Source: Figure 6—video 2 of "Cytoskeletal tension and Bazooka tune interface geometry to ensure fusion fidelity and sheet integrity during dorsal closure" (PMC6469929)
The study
The authors film living Drosophila embryos during dorsal closure, when the right and left flanks of the epidermis meet and fuse at the dorsal midline. They ask how segments are matched across the midline and how cell contacts change, and they alter cytoskeletal tension or the polarity protein Bazooka (Par3).

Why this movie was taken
It is one of the Bazooka perturbations. engrailed-Gal4 drives GFP-tagged BazΔ (C-terminal residues 969–1464 removed; earlier reported to act as a dominant negative in neurons) in the posterior compartment of each segment, called a stripe. Only stripes carry the GFP; the compartments between them (interstripes) are unlabelled. Colour is a heat map of GFP intensity, from dark blue (low) to yellow-white (high). Single panel, dorsal view, anterior left; upper and lower stripes belong to opposite flanks. Confocal projections; the printed clock runs 0 to 42.75 min, about 0.25 min per distinct frame. White arrowheads were added by the authors. Scale bar 20 µm.

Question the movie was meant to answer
Where is BazΔ found over time, and how do the stripes and their cell contacts behave at the midline?

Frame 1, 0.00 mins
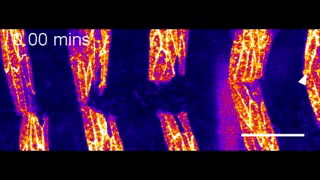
Dorsal closure seals a gap in the embryo's back. The two epidermal flanks advance over the amnioserosa, drawn by its contraction and by actomyosin at their leading edges, while filopodia help opposing cells find partners of the same segment and zipper together from both ends. New adherens junctions must then form at the midline. Bazooka helps position junctions; in this paper's companion movie of full-length Baz-GFP stripes, it lines side junctions but leaves the unfused front unmarked. Here engrailed cells express truncated BazΔ, so the GFP shows the altered protein, and the interstripe cells and amnioserosa are present but unlabelled.

Closure is partway through. The middle stripe pair is still about 10 µm apart, the pair anterior to it touches only at a narrow tip, and the outer pairs have met. BazΔ is concentrated along contacts between dorsoventrally stretched cells and in puncta, at levels that differ between cells, and it also marks parts of the midline contacts and of the unfused front.

In both flanks of the second and middle pairs, a dark wedge already separates the main stripe from a labelled cell at its posterior edge. This is probably an unlabelled cell: in normal closure an anterior-compartment "mixer" cell enters the stripe here and a posterior-compartment cell intercalates behind it (PMC2882433).

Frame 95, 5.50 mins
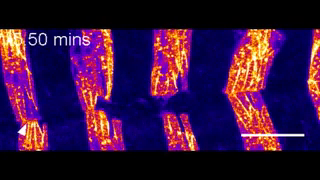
The flanks keep zippering inward. The middle pair's gap narrows from about 10 to 6 µm, near 0.8 µm/min, and the next anterior pair turns its narrow tip into a broader contact, although its posterior cells remain apart. Most of the apparent advance belongs to one flank, but the already fused seams shift the same way, so tissue drift contributes and unequal pulling cannot be inferred.

Faint GFP-bearing extensions come and go at the middle stripe's front and reach into the gap. They are probably protrusions searching for partners; cells carrying BazΔ evidently can still make them.

BazΔ stays along the fused posterior seam, with a bright focus at its anterior corner, and the newly marked anterior seam has straightened. In one flank's middle and adjacent anterior stripes, away from the front, long junctional lines give way to puncta. This could be BazΔ leaving junctions or clustering, but junctions moving out of the projected depth could look the same.

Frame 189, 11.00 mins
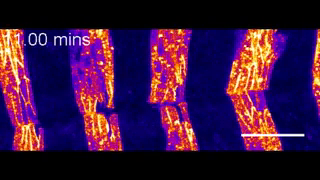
The middle pair reaches near-contact: its gap falls from about 6 to roughly 1 µm, mostly by 9–10 min, after which the fronts lie almost edge to edge. Both flanks now advance by similar amounts while the fused posterior seam barely moves, so this is real convergence rather than drift. The faint extensions from one flank's anterior front span much of the gap before it shuts, consistent with protrusions helping capture the opposite stripe. Alignment is imperfect, though: that stripe overhangs its partner anteriorly by about 3 µm.

In the next anterior pair, the lagging posterior cells close from about 7 to 2 µm while the anterior contact holds.

BazΔ still marks the two fused seams flanking these pairs, but no continuous line has formed at the middle pair, so recruitment there probably follows contact. In the anteriormost stripe, junctional lines sharpen and one zigzag contact appears only briefly. That flicker favours junctions shifting through the imaged depth as part of the loss noted earlier elsewhere, without excluding BazΔ redistribution.

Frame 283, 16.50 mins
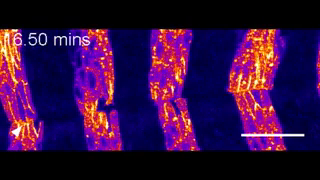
The middle pair goes from closing to joining. By about 13 min the last narrow gap has largely disappeared, first at the far flank's posterior cells, so contact forms cell by cell along a stepped front. The cleft inside the far flank's stripe was there before the fronts met, so it is not a failed join; it more likely holds an unlabelled cell carried in with its neighbours. The anterior overhang shrinks to about 2 µm but persists. No continuous BazΔ line has appeared there several minutes later, only puncta, so recruitment, if it follows contact, is slow.

In the next anterior pair, the posterior labelled cells stop approaching at about 2 µm, although the anterior cells hold their contact. The dark pocket between them is smallest near 14 min and then begins to widen, which simple slow zippering would not do. Unlabelled cells from the two flanks may be meeting there, or the tissue may be locally restrained.

BazΔ persists along the fused posterior seam, where the arrowheads point. One flanking cell is dim, so much of that line probably comes from the brighter flank. Other junctional lines weaken, and dim, rounded cell outlines emerge in the second stripe, consistent with changing imaged depth, perhaps with bleaching.

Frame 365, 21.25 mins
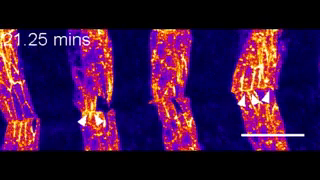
Closure now gives way to settling of the contacts already made. In the second pair, the posterior labelled cells remain about 2 µm apart beside a joined anterior part, but the dark pocket between them grows by more than half. An arrested zipper should stay the same or shrink, so unlabelled cells enlarging or becoming exposed at the surface seem likelier, though a shift in imaged depth could contribute.

The joined front there shows a clearer BazΔ line by the end. At the middle pair, BazΔ is only patchy at the anterior part of the join, and the dark cleft inside the stripe persists. BazΔ therefore gathers unevenly along new contacts.

The posterior seam stays straight and marked. Anteriorly, side junctions from the two flanks reach it at similar points, as expected of recently fused cells that meet end to end. The dim area spans about two opposing cell widths, which may be cell mismatch or a border too faint to see.

In the anteriormost stripe, parallel side junctions sharpen next to the seam, and a zigzag contact farther back now persists for about 2 min. Junctional BazΔ thus remains, although changing imaged depth could contribute.

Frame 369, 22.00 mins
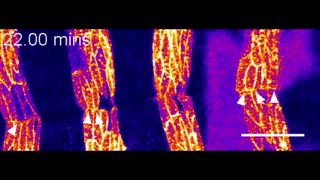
The junctions inside the stripes prove to be intact. BazΔ outlines cells throughout all four pairs at 22.00, including the middle and second stripes, where puncta had dominated. Such a change in every stripe within 0.75 min, with the clock skipping its usual steps, is far more likely a shift in sampled depth than mass recruitment to junctions. Earlier suggestions that BazΔ was leaving junctions or bleaching therefore look wrong. The featureless haze around the posteriormost stripes has no cell outlines and is not new expression.

Dim cells beside the anteriormost and posterior seams stay dim, favouring low expression there over depth. Both seams remain marked, as does the second pair's joined front, so BazΔ does persist at these contacts.

The middle pair's cleft and the second pair's dark pocket also persist, making them probable real gaps or unlabelled cells. Faint signal now nearly bridges the pocket's posterior edge, and the middle overhang looks smaller, but altered depth could explain both.

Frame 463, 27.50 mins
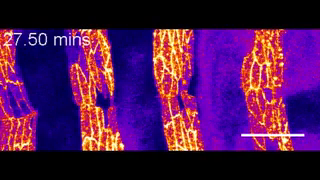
The join in the posteriormost pair is remodelling, while the other pairs mostly hold. Until about 25 min its seam is a straight, BazΔ-marked line. By 27.50 the anterior cells still share a bright contact, but that contact has become curved, and farther back the line breaks up around a small dim pocket edged by BazΔ. The dim area shrinks as labelled, punctate cell regions fill its posterior side. Cells there are probably still adjusting their contacts, perhaps around a low-expressing or unlabelled neighbour, although changing depth could contribute. BazΔ at a contact therefore need not mean that its shape is fixed.

In the second pair, a faint strand now persists along the posterior side of the dark pocket, nearly enclosing it, yet the pocket does not shrink. This makes a trapped unlabelled cell more plausible than slow zippering, but an arrested hole remains possible. The middle cleft and overhang persist, and the anteriormost seam stays straight and marked. The outline-free haze spreading between stripes is not evidence of new BazΔ expression.

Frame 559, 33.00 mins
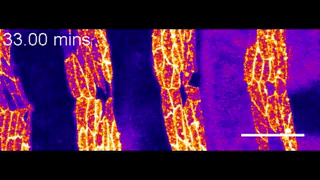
The newly joined flanks are consolidating and reshaping their contacts, with BazΔ now gathering along the fused edges. At the middle pair, the patchy signal becomes a continuous line across the anterior cells from about 29 min. The anterior overhang has nearly disappeared, so those opposing cells now meet almost edge to edge. Faint extensions from the anterior end of this join reach into the interstripe until about 30 min and then vanish. They are probably protrusions that retract as the contact matures.

The second pair's seam also gains a stronger BazΔ line and by 33.00 bends into shallow scallops, with side junctions from the two flanks meeting it alternately. Normal midline contacts likewise change from end-to-end to interlocking in the paper's unperturbed embryos, so these BazΔ cells appear to begin that step.

In the posteriormost pair, the BazΔ line straightens across most of the stripe and skirts one side of the dim pocket. This revises the earlier reading of a break-up: a low-expressing or unlabelled cell beside the seam now seems likelier.

The middle cleft and the second pair's pocket persist, and a dark slit widens beside the posterior labelled cell of the anteriormost stripe. All three lie toward the posterior edge, where unlabelled mixer cells are expected. All four seams shift together by about 2–3 µm, indicating tissue drift.

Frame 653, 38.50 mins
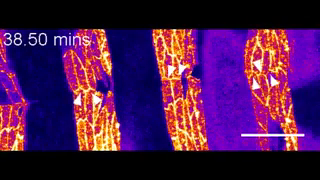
The system is mainly settling its contacts: all four seams hold, with BazΔ still along them, but they do not all settle into the same shape. At the middle pair, the dipped line of 33.00 is by 38.50 a nearly straight border between arrowheads. Side junctions from the two flanks meet it within about 1 µm, so these opposing cells lie almost in register, end to end. The second pair's seam, fused earlier, goes the other way: its zigzag deepens to about 1.3 µm, and each flank's side junctions meet it between those of the other. Cells there are interlocking while BazΔ stays on the contact, and tension is not measured here.

The posteriormost pair's dim pocket narrows by about a third until 37.50, after which an arrowhead covers it. A low-expressing neighbour may be losing apical area or being covered.

The middle cleft and the anteriormost slit persist, while the second pair's pocket loses roughly a third of its dark area after about 36 min as dim signal enters it. That suits an unlabelled or weakly labelled cell better than a fixed hole. A faint process extends from the anteriormost seam's posterior corner into the interstripe late on, possibly a protrusion. The seams again shift together by about 1.5–3 µm, continuing the drift rather than closing further.

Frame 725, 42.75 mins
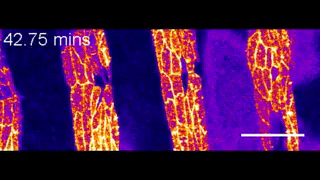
The joined epidermis is still adjusting its contacts as the movie ends. In the middle pair, the dark cleft extends across the midline from about 40 min: once mainly in one flank, it now reaches into the other and lengthens from about 6.5 to 10 µm. A dimmer strip already lay in line with it in the second flank, and the adjoining BazΔ-marked seam stays intact and nearly straight. The dark region narrows at each end, which would suit two unlabelled cells, one per flank, meeting at the midline; separating neighbours cannot be excluded without a membrane or nuclear label.

The second pair's seam remains joined but now follows a zigzag of about 1.5 µm, with side junctions from the two flanks clearly staggered. BazΔ-marked contacts can therefore take up an interlocking shape, at least here. Dim signal spreads across part of this pair's pocket, possibly from a neighbouring cell covering it or from an unlabelled cell beginning to express BazΔ.

The posteriormost pair's dim pocket remains visible. The anteriormost seam's process shortens and nearly vanishes, consistent with a retracting protrusion, and the slit beside it narrows. Without a matched control in the movie, neither the dark regions nor the differences between seams can be attributed to BazΔ.

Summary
Dorsal closure draws the two epidermal flanks over the amnioserosa until cells of matching segments meet, adhere and build new junctions at the midline. Here the cells of each engrailed stripe carry BazΔ, and they still close. At 0.00 the outer pairs had met, the second pair touched at a narrow tip, and the middle pair was about 10 µm apart. Faint protrusions entered that gap, which narrowed to about 1 µm by 11.00 as both flanks converged, and contact formed cell by cell until about 13 min. The middle seam was only patchily marked at 21 min but carried a continuous BazΔ line from about 29 min, and its anterior overhang had largely resolved by 33.00. All four seams then held to 42.75. The second pair's seam bent into a zigzag with staggered side junctions, while the middle seam stayed nearly straight. Dark wedges inside the stripes were present before fusion and persisted as pockets or clefts. The abrupt change at 22.00 probably reflects a change in sampled depth, so apparent earlier losses of junctional BazΔ are unreliable.

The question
The movie answers this partly. BazΔ lies along cell-cell contacts and in puncta, and it marks parts of the unfused fronts, whereas full-length Baz-GFP in the companion movie leaves the front unmarked until after fusion. BazΔ also lines the new midline contacts, unevenly and late. Corresponding stripes find each other and seal (0.00 to 22.00). Their contacts are not all static: the second pair's seam goes from about 0.9 to 1.5 µm of zigzag between 22 and 43 min, resembling the interlocking of unperturbed embryos, while the middle seam, fused later, remains mostly end to end. The movie cannot show whether BazΔ delays or alters interlocking. It has no matched control, no view of endogenous Bazooka and no label in interstripe cells.

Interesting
1. The pocket, cleft and slit lie toward the posterior side of their stripes, and in the second and middle pairs they are already present at 0.00 with a labelled cell behind them. In normal closure a "mixer" cell from the anterior compartment enters the stripe here and a posterior-compartment cell intercalates behind it (PMC2882433); native stripes in the companion movies show the same dark wedge. They are therefore probably unlabelled cells rather than faults caused by BazΔ. My confidence is moderate. A membrane and nuclear label with an engrailed reporter would tell.

2. At the middle pair, a continuous BazΔ line appears about 16 min after contact. A full-length Baz-GFP stripe in the companion movie also shows a delay, of roughly 10 min. Junctions may mature before they accumulate either protein. My confidence is low to moderate because depth changed and each is one stripe. Full z-stacks with E-cadherin would time each arrival.

3. Faint processes extend from seam corners after fusion (middle pair until about 30 min, anteriormost pair from about 38 min) and then retract. Protrusive activity may outlast sealing. My confidence is low. A membrane and actin reporter, with local protrusion inhibition, would test this.

